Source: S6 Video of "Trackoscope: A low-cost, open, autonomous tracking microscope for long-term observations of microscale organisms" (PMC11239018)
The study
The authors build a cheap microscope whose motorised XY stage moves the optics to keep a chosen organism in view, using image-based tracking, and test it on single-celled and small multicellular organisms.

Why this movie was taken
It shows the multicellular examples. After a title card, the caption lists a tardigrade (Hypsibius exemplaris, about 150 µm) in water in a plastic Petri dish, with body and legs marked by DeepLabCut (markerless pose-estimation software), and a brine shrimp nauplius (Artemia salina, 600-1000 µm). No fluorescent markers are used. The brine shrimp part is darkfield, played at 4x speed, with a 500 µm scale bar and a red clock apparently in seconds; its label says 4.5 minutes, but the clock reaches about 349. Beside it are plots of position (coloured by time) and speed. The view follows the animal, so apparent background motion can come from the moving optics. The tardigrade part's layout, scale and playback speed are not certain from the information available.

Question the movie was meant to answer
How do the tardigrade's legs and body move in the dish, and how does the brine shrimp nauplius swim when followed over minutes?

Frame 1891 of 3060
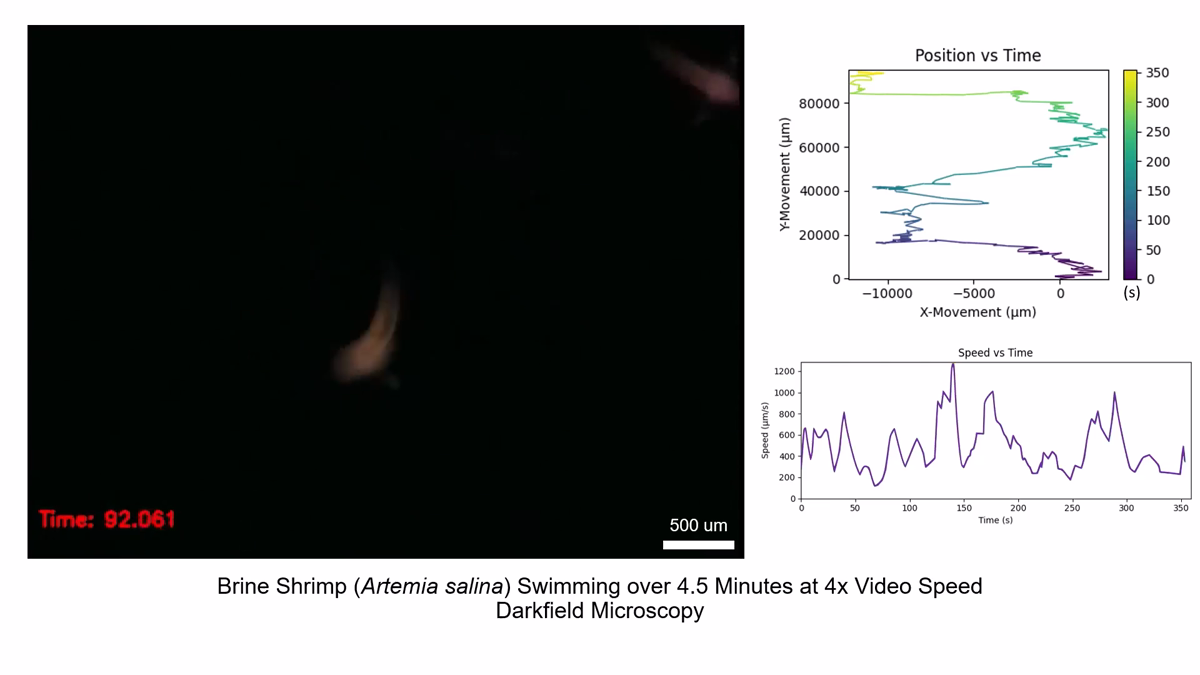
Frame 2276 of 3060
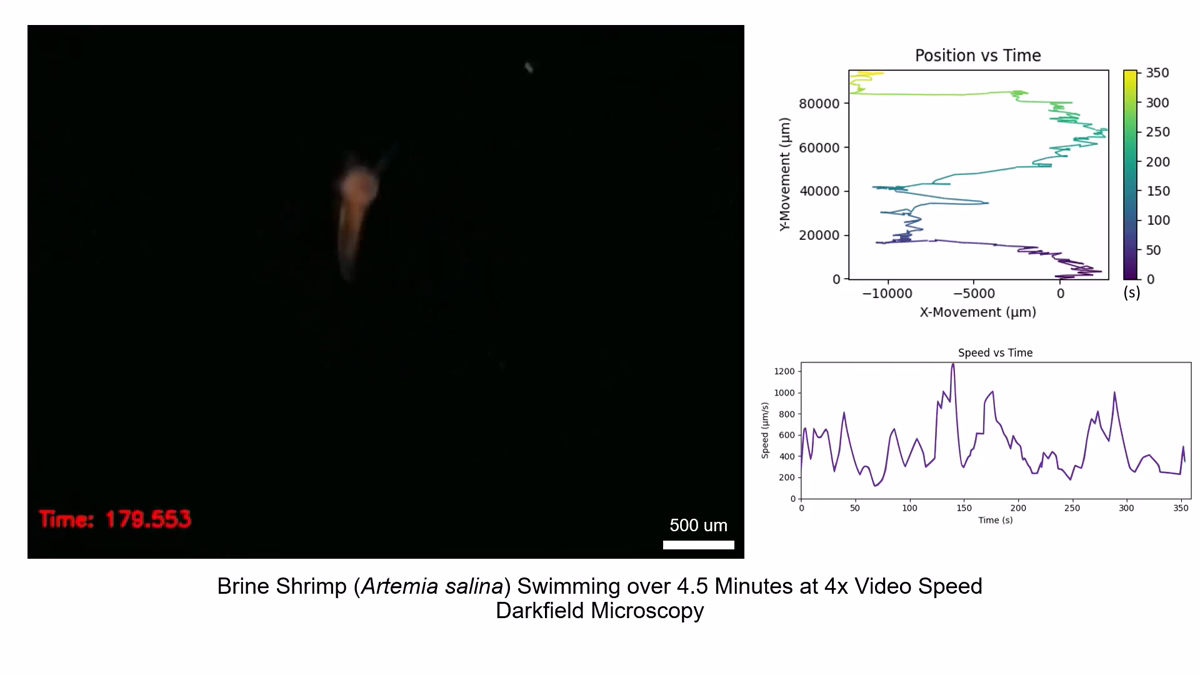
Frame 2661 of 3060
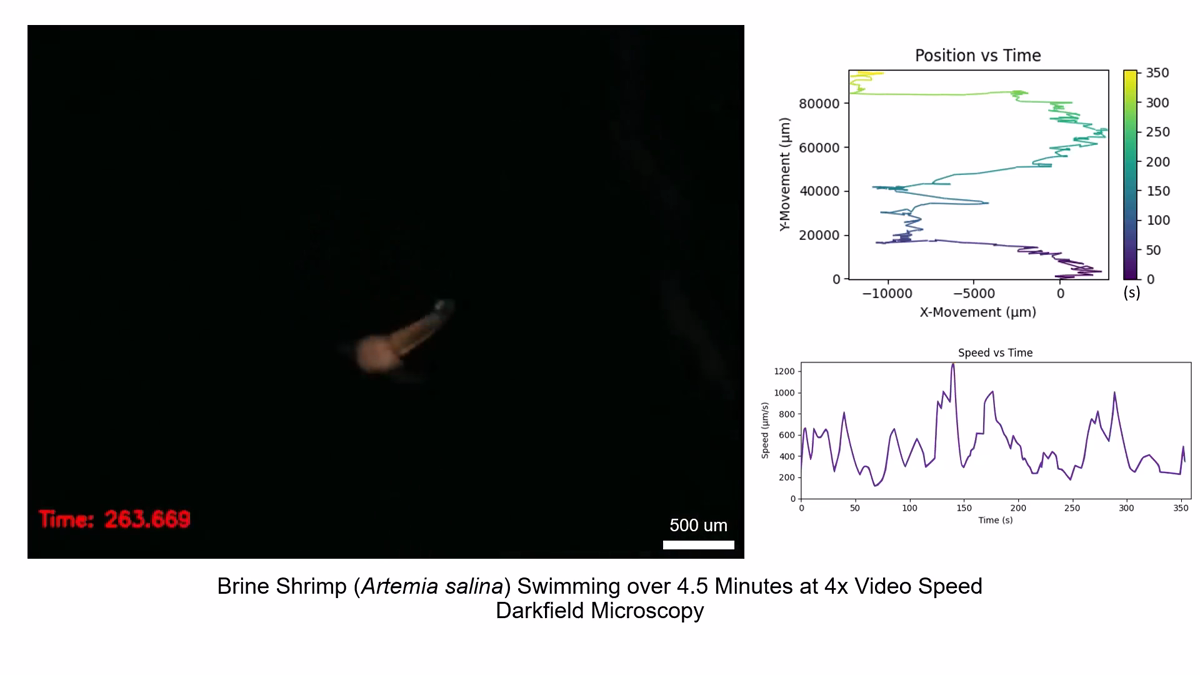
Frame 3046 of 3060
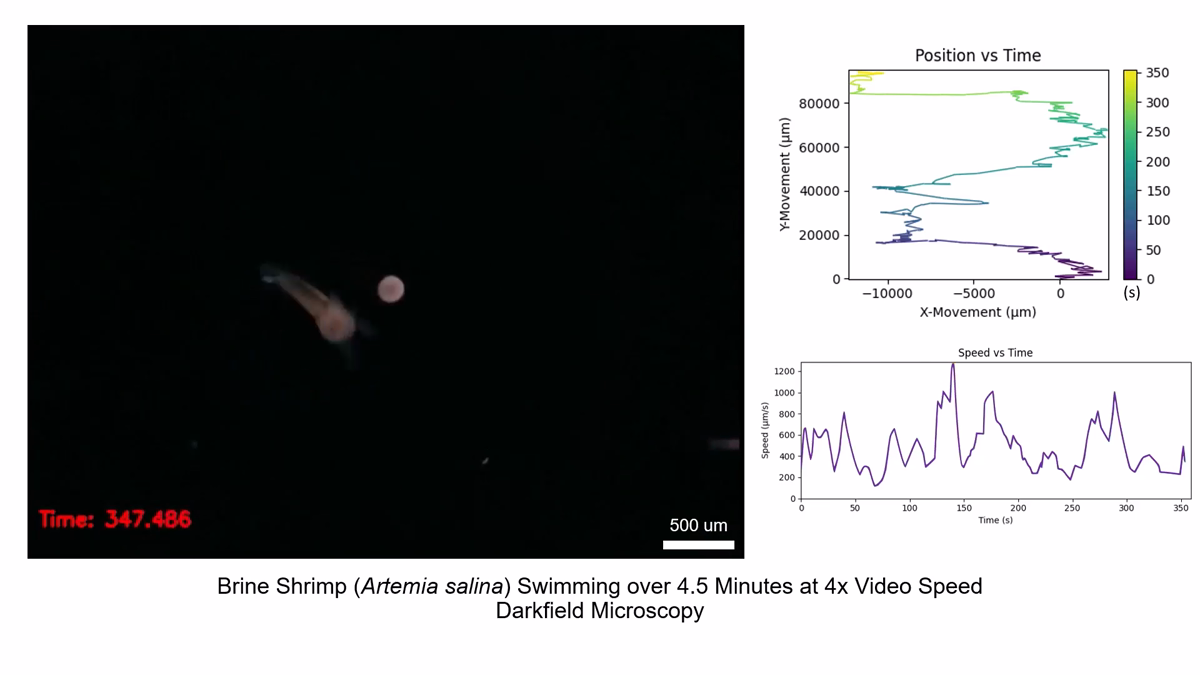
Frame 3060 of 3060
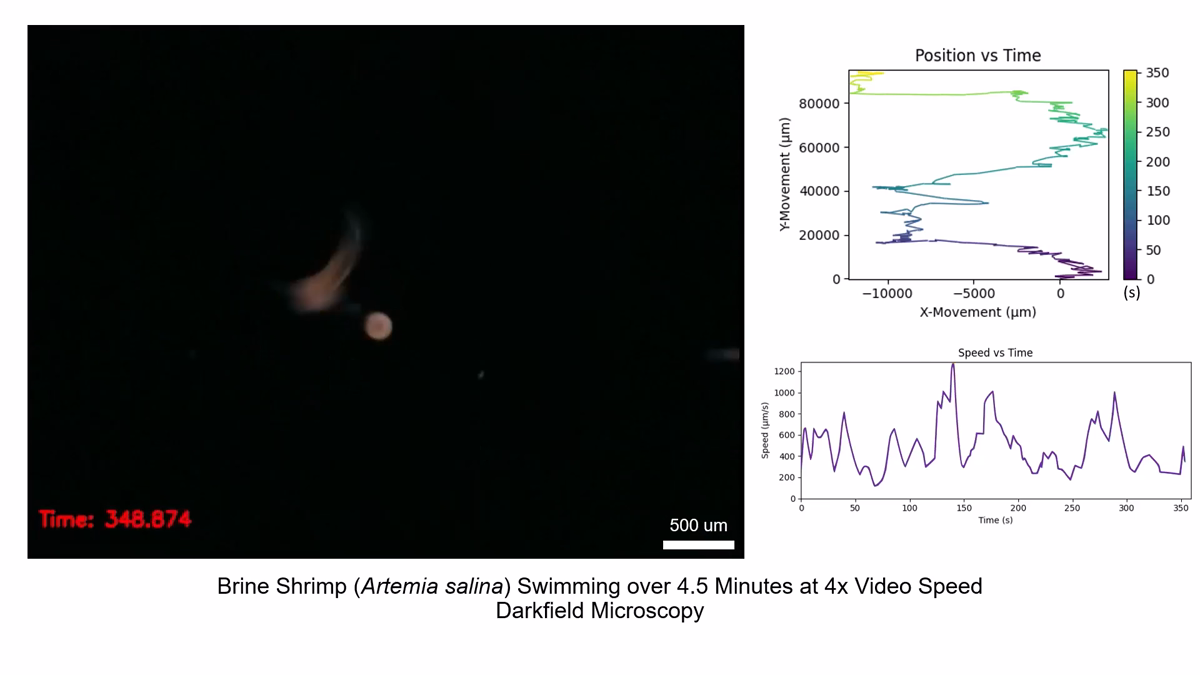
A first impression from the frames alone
Larva alternates steady-heading fast runs with slow, active looping. Seen: the head usually points about 90° away after 1.4 s. It holds a steady direction at clock times of about 38-44, 140-144 and 286-296 s, and all three coincide with plotted speed peaks of about 800, 1,280 and 1,000 µm/s. In slow phases near 60-70 and 318-345 s the larva keeps turning but gains little ground on nearby objects. Established: nauplii row with the second antennae, and unequal strokes turn the body. Inference: the larva may switch between two motor states, balanced rowing and biased rowing, so plotted speed would partly measure how long heading is held rather than effort. Not every peak was checked: the rise to about 1,000 near 176 s was not tied to a steady heading.

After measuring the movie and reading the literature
Brine shrimp larva: circling versus straight fast swimming
One tracked brine shrimp larva mostly turns on the spot and sometimes swims straight and fast, which the paper already says; the link between steadiness and speed is weak, and the position plot beside the movie disagrees with background objects.

What cannot be tested comes first. Nauplii row with their second antennae, and unequal strokes would turn the body, but the decoded frames are about 1.34 s apart, so neither strokes nor turn direction can be measured. The motor cause is untested. There is one larva and one recording.

Evidence against the reader's version: only 2 of 11 plotted speed peaks have a steady heading at the peak itself, and 3 of 7 steady bouts are below 650 um/s, two of them slow. Heading persistence favours one component over two. In simulation this test finds clean two-state switching in 27 to 38 of 40 runs but noisy switching in only 8 to 28 of 40, so it argues against clean switching without excluding rare or noisy switching.

Evidence for it: the three named bouts are really steady (resultants 0.92, 0.99, 0.85 from 5, 3 and 8 samples) and the slow phases are not (0.46, 0.14). Of 5 peaks above 700 um/s, 4 have a steady window within 4 s, against 0 of 6 smaller peaks. Over the record rho is 0.28, beyond the circular-shift range, and 0.19 without the three named windows.

One cyst in view gives an independent check on one run and one looping episode. In the run the larva gains 557 um/s net with straightness 0.84. For the next 45 s its step speed is 378 um/s but its net speed 66 um/s, straightness 0.17. Cysts shift by about 45 um/s relative to each other, so the larva's net progress while looping is close to the error. It is still swimming, not resting.

The plotted position should be read with caution. During this looping the plotted Y rises by about 7.7 mm while the larva moves 1.3 mm in y relative to the cyst. Platform position is integrated from velocity, and the in-frame term uses the starting position; either might accumulate error, but neither was shown to be responsible. Plotted speed is not validated either: its correlation with background-referenced speed is 0.38 with loose linking and 0.10 to 0.17 with strict linking.

The paper already describes circular lurching, a clockwise circle attributed to a stronger left antenna, and fast linear motion once coordinated; the rebuttal repeats it. Figs 2-4 and S3 Fig add no Artemia data. No Artemia appears in S3 Video. Title and abstract searches found no closer open paper. What remains is a modest quantification and a warning about one plot.

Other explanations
1. Two discrete motor states, about 15%. For: 4 of 5 large speed peaks have a steady window within 4 s. Against: no second component, 9 of 11 peaks not steady at the peak, slow steady bouts. The power limits above prevent exclusion.

2. The plotted position and perhaps speed are distorted by the analysis; about 70% for position, 40% for speed. For: from 296-302 s to 342-350 s plotted Y rises from about 85.9 to 93.7 mm, or 7.7 mm (few coloured pixels per bin), while the larva moves 1.3 mm in y relative to a cyst, a gap that the observed cyst drift of about 1 mm does not fill. In linked background intervals net y is -0.9 mm in 42 s with strict linking and -2.7 mm in 95 s with loose linking, against about 11 and 25 mm expected from the plot's mean slope. Platform position is integrated from velocity, and the in-frame term is relative to the START. Speed correlation with background-referenced speed disappears under strict linking: rho 0.10 (n=32) and 0.17 (n=52), against 0.38 (n=72) with loose linking. Against: loose linking may pair wrong objects, strict linking excludes fast steps and narrows the range; 29 intervals before 290 s give rho 0.47. Which step causes the mismatch is untested.

3. Tracker swapping to another larva, or contact, explains slow phases, below 10%. Against: the large larva stays tracked at 226-260 s, when others pass, and looping at 299-345 s is mostly without a near neighbour. Contact was judged by eye, not counted.

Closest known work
Nearest opened: PMC11239018 (source) reports the same larva, the same circling versus fast linear contrast and the same left-right cause. Left as new: only the numbers (weak rho, cyst-anchored straightness) and the mismatch of the position plot.

PMC7671147 (opened by passages): barnacle nauplius kinematics; cites Williams 1994 on rowing propulsion in Artemia larvae, which I did not read. PMC8003060 (opened by passages): Artemia franciscana swimming speed assays, no loop or run analysis in the passages seen. PMC3480368 and PMC8268059 (search abstract only): copepod nauplius kinematics and a two-legged nauplius model.

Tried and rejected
First segmentation included the white caption area; the second switched to another larva near frame 2515; both replaced. Handedness (the paper's clockwise claim) cannot be tested: turns alias at 1.34 s. Motion direction and heading differ by a median 62-96 deg, so step direction is also aliased. An earlier draft leaned on rho 0.38 for plotted versus background-referenced speed; strict linking removed it. It also gave the late Y rise as 9 mm; re-digitised it is about 7.7 mm. That the printed in-frame formula itself causes the drift was not shown. S6 at another sampling was refused.

